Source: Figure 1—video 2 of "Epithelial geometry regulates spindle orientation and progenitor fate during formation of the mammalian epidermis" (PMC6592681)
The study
The authors film basal progenitor cells, the innermost layer of the epidermis, in skin explants from mouse embryos. They measure the angle of each division relative to the plane of the basal layer, follow the daughters' positions, and test whether the planar cell polarity gene Vangl2 affects these.

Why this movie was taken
It is an example from the basic description of basal cell divisions in live, flat-mounted E14.5 skin. The caption gives the genotype as Vangl2 Lp/Lp (homozygous Looptail point mutant); the related figure legend describes its stills as wild type, so the genotype is not certain. K14-H2B-GFP (shown in grey) marks nuclei and chromatin of epidermal cells; membranes are not labelled. Top panel: planar view. Bottom panel: XZ view (depth) of the tissue. Z-stacks were taken every 10 min; the file repeats frames, so video frames are not equal time steps. No clock or scale bar is visible in the supplied frames.

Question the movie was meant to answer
How is a basal cell's division oriented relative to the epithelial plane, and where do the two daughter nuclei lie afterwards?

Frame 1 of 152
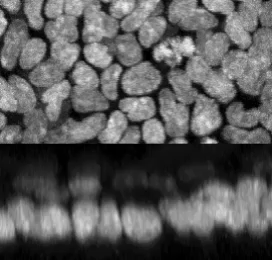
The basal layer of the embryonic epidermis is a packed sheet of progenitors resting on a basement membrane, and it has to both widen and feed the layers above. Division angle contributes to that balance. A spindle lying in the plane leaves both daughters in the basal layer at first, whereas a tilted or upright one places one daughter higher, toward differentiation. In older embryonic epidermis, the cortical cue LGN, with partners such as NuMA, helps set upright divisions, but at E14.5 LGN is reported not to localize to the cortex or affect the angle [PMC6959978], so what orients these cells is less clear. The movie asks where one division's chromatin, and then its daughter nuclei, end up.

In depth, K14-H2B-GFP nuclei form a strong basal row with fainter nuclei above, probably early suprabasal cells carrying less reporter. The dermis below, where K14 is inactive, is dark.

Most basal cells are in interphase, their smooth nuclei deformed by crowding. One cell has already entered mitosis: its chromatin is condensed into bright, ragged clumps without a smooth nuclear outline, most like prometaphase. Its neighbour has an unusually large, rounded nucleus with fine, even texture, which suggests replicated DNA in G2 or the start of prophase. The depth section appears to pass through this nucleus, seated in the basal row, so it is probably the cell to follow. No division axis is set yet.

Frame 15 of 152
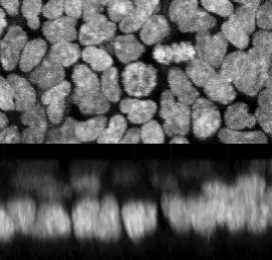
The large central nucleus has entered prophase. Its fine, even chromatin has condensed into coarse threads, many near the rim, while the nucleus has become smaller and rounder. This supports the earlier G2/early prophase reading. Darker pockets remain among the threads, probably nucleoli or nuclear space left by compaction. The smooth overall contour suggests that the envelope still holds the chromosomes together. Wider dark space around the nucleus fits the start of mitotic rounding, though unlabelled membranes leave that unproven. In depth it still sits in the basal row, and no plate yet gives a division axis.

The neighbouring cell has gone further: its scattered chromosomes first gathered into an uneven band, then straightened into a compact metaphase plate. Microtubules presumably drove this congression. Because the plate appears edge-on in the planar view, its spindle probably lies near the epithelial plane, although the depth section does not pass through it to measure tilt. Surrounding nuclei remain in interphase.

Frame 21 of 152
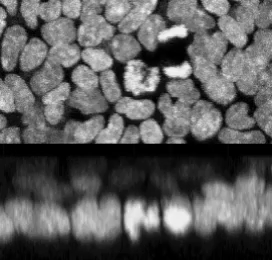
The neighbouring cell has entered anaphase. Its plate has split into two compact, nearly parallel chromatid sets, now more than a nuclear width apart. Cohesin cleavage must have released the sisters, and kinetochore microtubule shortening plus spindle elongation probably separated them. From above each set is a thin bar, while in depth the one set that is caught is a full round disc standing within the basal row. The chromatid plate therefore stands upright and its spindle ran almost in the epithelial plane, which strengthens the earlier reading of a nearly planar division, although the other set lies outside the depth section. The dark gap between them probably contains the spindle midzone; without a membrane label, furrowing cannot be judged. An adjacent nucleus now lies flattened against one set, perhaps pushed by the elongating cell.

The central cell has reached prometaphase. Its smooth nuclear outline is gone, implying envelope breakdown, and its chromosomes form a thick, ragged horseshoe around a cleared pocket. In depth they appear as two clumps at basal level. Nascent spindle microtubules probably occupy that pocket and push the chromosome arms outward, as in prometaphase rings elsewhere. Its division axis remains unset.

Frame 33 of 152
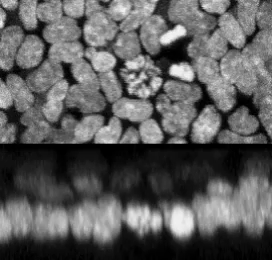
The central cell is still in prometaphase and its chromosomes have not yet congressed. The horseshoe closed into a ring around a cleared core, then the core filled with separate chromosome clumps. Microtubules are probably capturing kinetochores and drawing chromosomes inward from the ring while the spindle is still organizing. In other cells, the spindle checkpoint delays anaphase while unattached kinetochores remain. A round planar outline might suggest a plate seen face-on, hence an upright spindle, but in depth the chromatin is a thick cluster of clumps at basal level. The division axis therefore remains open.

The neighbouring cell is probably moving from late anaphase into telophase. Its chromatid sets have shortened and tilted out of parallel, with no further separation, so spindle elongation is probably finished. The dark space between them has narrowed as surrounding nuclei move in, consistent with furrow ingression, though the membrane is unlabelled. The set caught in depth is still a tall disc spanning much of the basal row, which continues to fit a nearly planar division, and the brightness of both sets shows that decondensation has barely begun.

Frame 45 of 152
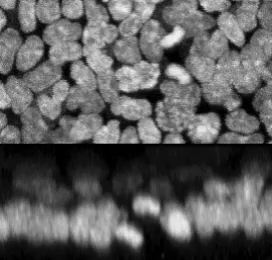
The central cell has entered anaphase and finally shows its division axis, which is oblique and steep, about 55° from the epithelial plane in the depth view. It went from a prometaphase cluster to two separated chromatid sets between successive stacks, 10 min apart, so metaphase was not captured, but the checkpoint was presumably satisfied in that gap. In depth, one set lies at the base of the basal row, toward the basement membrane, while its sister lies at the top, just beneath the faint suprabasal nuclei. Both plates tilt roughly perpendicular to the line joining them, as expected for sisters pulled along a slanted spindle. The upper daughter is now placed toward the suprabasal compartment, but its fate and final position remain open.

The planar view shows both sets side by side despite their different depths, so it probably combines several depths. The neighbour's sets are still condensed but now curved, consistent with telophase, and the one seen in depth has begun to lean.

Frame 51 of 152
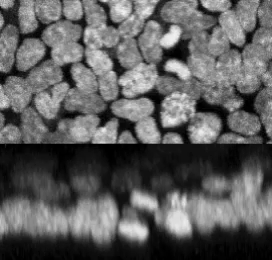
The central cell is in late anaphase or early telophase, and its division has become steeper. The chromatid sets are no farther apart, so spindle elongation has probably ended, but in depth they now lie more nearly one above the other. The lower set has levelled out against the base of the layer, while the upper stays tilted beneath the suprabasal nuclei. From above, the two textured patches have merged into one oval, as expected for plates stacked almost face-on. Cortical pull on the spindle or crowding could cause this late turn; neither is visible. The sets remain condensed, so daughter nuclei have not re-formed.

The neighbour's sets have become shorter, more bent and slightly closer, consistent with telophase and cytokinesis, though furrowing remains unseen.

A third nearby cell has entered mitosis: its finely granular nucleus has shrunk into bright, coarse threads, fitting late prophase or early prometaphase. Bright strands newly seen in depth beside the central cell may be its chromosomes, but that match is uncertain.

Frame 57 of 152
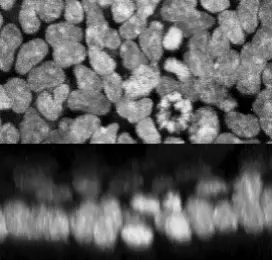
The central cell is progressing through telophase with its daughters still stacked. In depth, the lower chromatid set has become thicker and rounder at the base of the layer, probably as chromatin begins to decondense and a nuclear envelope re-forms, although H2B cannot show the envelope. The upper set has levelled out beneath the suprabasal nuclei, so the two now lie more nearly parallel to the epithelial plane. Their separation has hardly changed, so the steep arrangement has outlasted spindle elongation. This does not yet show that the upper daughter has left the basal layer.

The neighbour is also in telophase, its daughters out of step in shape: one set has rounded up while the other remains a bar. They have moved slightly closer.

The third cell is now clearly in prometaphase, its threads rearranged into a knobbly ring around a cleared core. Spindle microtubules probably occupy that core. The central cell passed through a similar ring before dividing steeply, but the ring alone does not fix this cell's axis.

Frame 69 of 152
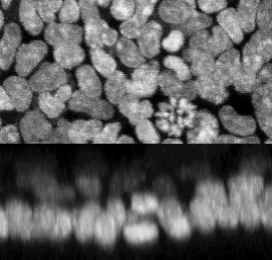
The central cell's daughters are probably re-forming nuclei in telophase while still stacked. In depth, the lower chromatin mass has broadened along the base of the layer and the upper one looks plumper and two-lobed. From above, their overlapping patch is dimmer and finer-grained, consistent with chromatin decondensing. The two masses have become more directly aligned one above the other, so the axis is now about 75° from the epithelial plane, and the gap between them is slightly narrower. The upper daughter has not risen farther, so nothing yet shows delamination.

The neighbour's daughters are also rebuilding: one is a rounded, indented nucleus and the other a thicker crescent, with smoother edges and a little closer together.

The third cell remains in prometaphase. Its ring broke into radial spokes, then a rosette of clumps filling the core, probably as microtubules draw chromosomes inward. The bright strands seen in depth have gone while its chromosomes stay condensed. This cell lies at the edge of the depth section and its near rim has drawn back, so the strands were probably that rim; if so, its chromosomes sit at the top of the basal row, higher than the central cell's did before anaphase.

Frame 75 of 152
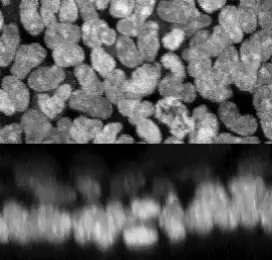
The third cell has probably entered anaphase. Its rosette of chromosomes has been replaced by two partly overlapping patches, a broad open ring and a smaller, more compact one, which fits two chromatid sets just beginning to part, though an unevenly aligned plate could look similar. From above they are offset along one line within the sheet, but their overlap also leaves room for a difference in height. The depth section catches at most a faint tip of this cell, high above the neighbour's daughter, so its tilt, and which set is higher, remain unmeasured.

The central cell's daughters are still stacked. The upper chromatin has lost its two lobes and become a smoother, slightly tilted oval, while the lower stays broad at the base. Their smoother planar texture supports nuclear re-formation. The gap is little changed or slightly smaller, so the upper daughter is not moving away toward the suprabasal cells.

The neighbour's daughters remain compact and brighter than interphase nuclei; one is more curved, so decondensation is incomplete.

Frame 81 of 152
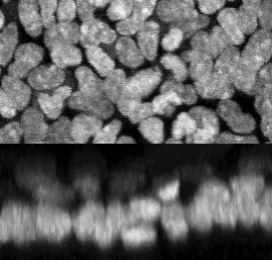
The third cell has completed chromosome separation and is probably in late anaphase or early telophase. Its overlapping ring and patch resolved between stacks into two bright, compact, curved chromatid sets with a clear dark space between them from above. Spindle elongation probably drove this. Seen from above they stand almost as far apart as the central cell's sets did along their slanted axis, so this division has a large in-plane component. The depth section now crosses one set, which sits above the basal row, level with the faint suprabasal nuclei and higher than the central cell's upper daughter. The other set lies outside the section. The division may therefore be oblique, or the cell may have divided from an already raised position; the high strands seen earlier at its edge favour a raised start.

The central cell's daughters remain stacked within the basal row, one broad at the base and the other above it. The gap between them is little changed and the upper daughter has not risen. The neighbour's daughters are smoother and fuller but still bright, so their nuclear rebuilding is continuing.

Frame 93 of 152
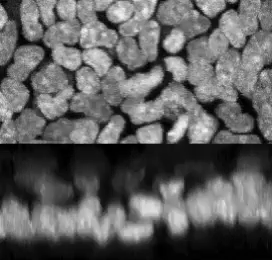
The central cell's daughters are probably in late telophase or early G1, rebuilding their nuclei while still stacked. In depth, the upper nucleus has thickened into a smooth block in the upper basal row, while the lower remains flattened along its base. The two now nearly touch and are offset sideways, so their near-vertical arrangement has slanted slightly. Nuclear expansion and crowding could cause this shift; so could the upper daughter beginning to settle back among the basal cells. It has neither risen into the suprabasal compartment nor reached the base, so its fate is still open. From above, their shared patch is longer and more bent.

The neighbour's daughters have become fuller and rounder, consistent with continued decondensation into small early G1 nuclei.

The third cell's chromatid sets now differ in appearance: one has faded into a broad, grainy patch, while the other forms a compact bar. The raised chromatin in depth has also dimmed and broadened, suggesting telophase decondensation, although depth may contribute to the difference.

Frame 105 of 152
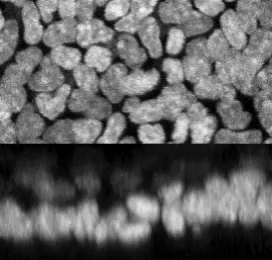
The central cell's daughters are probably in early G1, their nuclei filling out against each other while still stacked in the basal layer. In depth, the lower nucleus is still a low slab along the base, while the upper one has become a smooth oval, tilted so that its low end points down into the space just beyond its sister's edge. The dark gap has narrowed further although the upper nucleus has barely changed height, so decondensation and nuclear import probably account for more of this contact than descent does. The sideways offset is much the same, leaving reinsertion into the basal row possible but undemonstrated; the upper daughter has still not moved toward the suprabasal cells.

The neighbour's daughters are now small, smooth-edged nuclei approaching interphase brightness, so their nuclear rebuilding is nearly complete.

The third cell is following: its compact bar has widened and dimmed, and its grainy sister now blends with surrounding nuclei. The raised chromatin in depth has also faded, fitting continued decondensation in telophase, although overlap hides where that daughter ends.

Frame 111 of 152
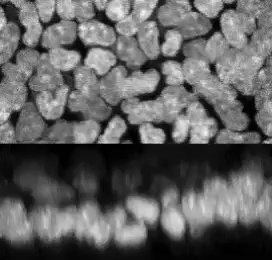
The central cell's daughters are probably in early G1 and still stacked, with their sideways offset only slightly larger. In depth, the lower nucleus remains a flat body along the base and has shifted by a small fraction of its width. The upper nucleus's top stays at nearly the same height, and its low end still projects beyond the sister's edge. This could be a first step toward reinsertion into the basal row, but nuclear reshaping under crowding or slight tissue movement could produce the same small change. The upper daughter has not risen toward the suprabasal cells.

The neighbour's daughters remain small, compact nuclei. One appears to lie in the depth section as a smooth oval reaching the base of the row, supporting a basal position for that daughter. The fainter chromatin above it has dimmed and shrunk, by decondensing or by leaving the section, so the third cell's raised daughter can no longer be followed reliably. Image smoothing makes finer chromatin texture unreliable here.

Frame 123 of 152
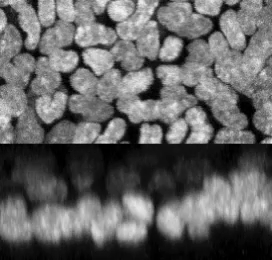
The central cell's daughters remain stacked in early G1, and the upper nucleus is turning upright rather than settling into the basal row. In depth, it has changed from a shallow slant to a steeper one: its top is still just beneath the faint suprabasal nuclei, while its low end stays beside the upper edge of the lower sister. Its centre has moved back over that sister, so the small extra offset seen before has not developed into a slide, and from above their shared patch has shortened into a compact oval. The upper cell may be extending a basal foot toward the basement membrane, but lateral squeezing by neighbours could equally rotate its nucleus, and unlabelled membranes leave this open. The lower nucleus stays broad at the base.

The neighbour's daughters are fuller and more rounded, consistent with continued early G1 growth. The one in depth still reaches the base of the row, supporting a stable basal position.

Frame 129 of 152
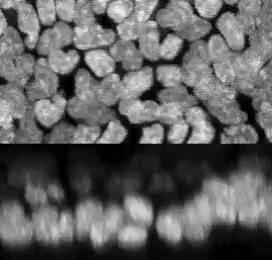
The central cell's daughters are holding their stacked arrangement in early G1 while their nuclei keep filling out. In depth, the upper nucleus is a plumper, steeply slanted oval, with its top still just beneath the faint suprabasal nuclei and its low end beside the upper edge of its sister. The lower nucleus remains a broad oval at the base. Both daughters, the neighbour's basal daughter and the rest of the basal row all sit slightly deeper than before, by similar amounts, so this is tissue movement or drift. The upper nucleus has kept its height relative to its surroundings: it shows neither reinsertion nor delamination, and the basal foot I suggested remains speculative.

The neighbour's daughter in depth still reaches the base, consistent with a stable basal position. Farther away, faint chromatin above the basal row now resolves into two clumps; these could be separate suprabasal nuclei or a division, and one section cannot decide.

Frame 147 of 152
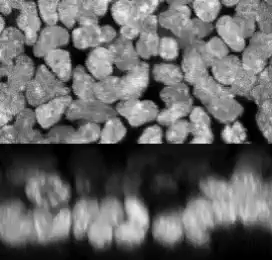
The central cell's daughters are still in early G1, and the upper nucleus is turning more upright against its sister. In depth, it has narrowed from a slanted oval into a steep, curved column whose low end now merges with one side of the lower nucleus. Its top has barely changed height, so it has not delaminated. Lengthening beside the sister is compatible with the upper cell reaching toward the basement membrane, but the nuclei's boundaries are no longer resolved, and crowding could reshape the nucleus the same way.

A fourth cell, beyond the daughters of the third, has entered mitosis: its grainy chromatin condensed into a ragged mass, then separate clumps, then a tighter cluster, fitting prophase to prometaphase with chromosomes probably gathering.

Above the basal row, the two faint clumps I noted opened into an arch and then a lumpy ring around a dark core, and they brightened well above the other suprabasal nuclei while doing so. Condensing chromatin would explain both changes, so a suprabasal cell in prophase or prometaphase is the likelier reading; in other work, suprabasal cells at this age divide about as often as basal ones [PMC12331242]. A large nucleus moving into the section, with a dark nucleolar centre, remains possible.

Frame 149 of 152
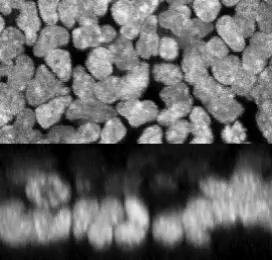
The tissue did not visibly change. Every nucleus keeps its place and outline, and only fine chromatin grain differs, which is compression in a repeat of the same stack. The lack of progress in the fourth cell's condensed cluster and the suprabasal ring therefore says nothing about mitotic delay.

The arrangement reached so far still stands. The central cell divided steeply, and its early G1 daughters remain in contact: the lower nucleus lies broad at the base of the layer, while the upper one stands as a curved column with its low end against one side of its sister. The upper daughter has neither joined the suprabasal nuclei nor clearly settled at the base. A steep division has thus placed the daughters at different heights without yet showing that the upper one is committed to differentiation. In other embryonic skin explants, 44 of 94 upper daughters of perpendicular divisions were later taken back into the basal layer and the rest stayed in the second layer [PMC8163813], so both outcomes remain possible here.

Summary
Basal progenitors maintain their sheet while supplying the layers above. Spindle angle sets each daughter's starting height, but later movement can change it. The file shows 25 successive stacks, each held for about six frames, so at 10 min per stack it covers about 4 h.

The central cell was basal and probably in G2 or early prophase at frame 1, in prophase by 15 and prometaphase by 21–33. About 40 min after its envelope broke down, at 45, it was in anaphase, with chromatid sets at different depths along an oblique, steep axis. Its daughters became more vertically stacked from 51 to 75, about 50 min, while their chromatin began to decondense. The nuclei then filled out into near contact with a slight sideways offset (93–111), came back into line (123–129), and by 147–149 the upper one was a steep column with its low end beside its sister.

The neighbour, condensed at frame 1, separated its chromatids widely across the plane by 21; its upright plates mark a nearly planar division, and at least one daughter stayed at the base. A third cell, probably already raised, divided between 75 and 81 with a large in-plane component. A fourth entered mitosis near the end. Most other nuclei stayed in interphase, so each cell's mitosis ran on its own schedule.

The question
The movie answers this partly. The central division's orientation is clear: it was oblique at anaphase, about 55° from the sheet (frame 45), and about 75–80° in telophase (69–75). Its daughters began at different depths within the basal row, one along the base and one just beneath the suprabasal nuclei. The upper nucleus never joined the suprabasal layer. By 147–149 it reached down beside its sister while its top stayed high, which is compatible with early reinsertion but does not prove it. In similar skin, nearly half of upper daughters from perpendicular divisions return to the basal layer [PMC8163813]. Final positions and fates remain open because membranes are unlabelled and filming stops too soon. The uncertain genotype prevents any conclusion about Vangl2.

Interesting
1. The sister chromatin masses turned steeper after separating, by about 20° in 50 min (45–75). Such telophase correction is known in this tissue. In wild-type skin at E14.5, oblique divisions that keep a basal contact usually turn planar, whereas those without contact turn either way [PMC6959978]. Turning upright here suggests, as a guess, that the upper daughter had lost its basal contact. I am fairly confident of the rotation, although angles come from one fixed depth section. Test: measure three-dimensional angles with membrane and spindle labels, compare confirmed genotypes, and perturb α-E-catenin, afadin or actomyosin.

2. The upper nucleus stretched downward while its top held its height (123–149). The cell may be extending a basal process that later guides reinsertion. The shape change is reasonably clear, but the process is a guess, and crowding could do the same. Test: use mosaic membrane labelling with a basement-membrane marker, follow daughters longer, and stain for K10.

3. Chromatin above the basal row brightened and formed a lumpy ring (129–149), suggesting mitosis in a suprabasal cell and thus stratification partly independent of basal divisions, in line with reports of dividing suprabasal cells at this age [PMC12331242, PMC8163813]. Confidence is moderate, because a large interphase nucleus entering the section could look similar. Test: film further, and stain for phospho-histone H3 with K10.

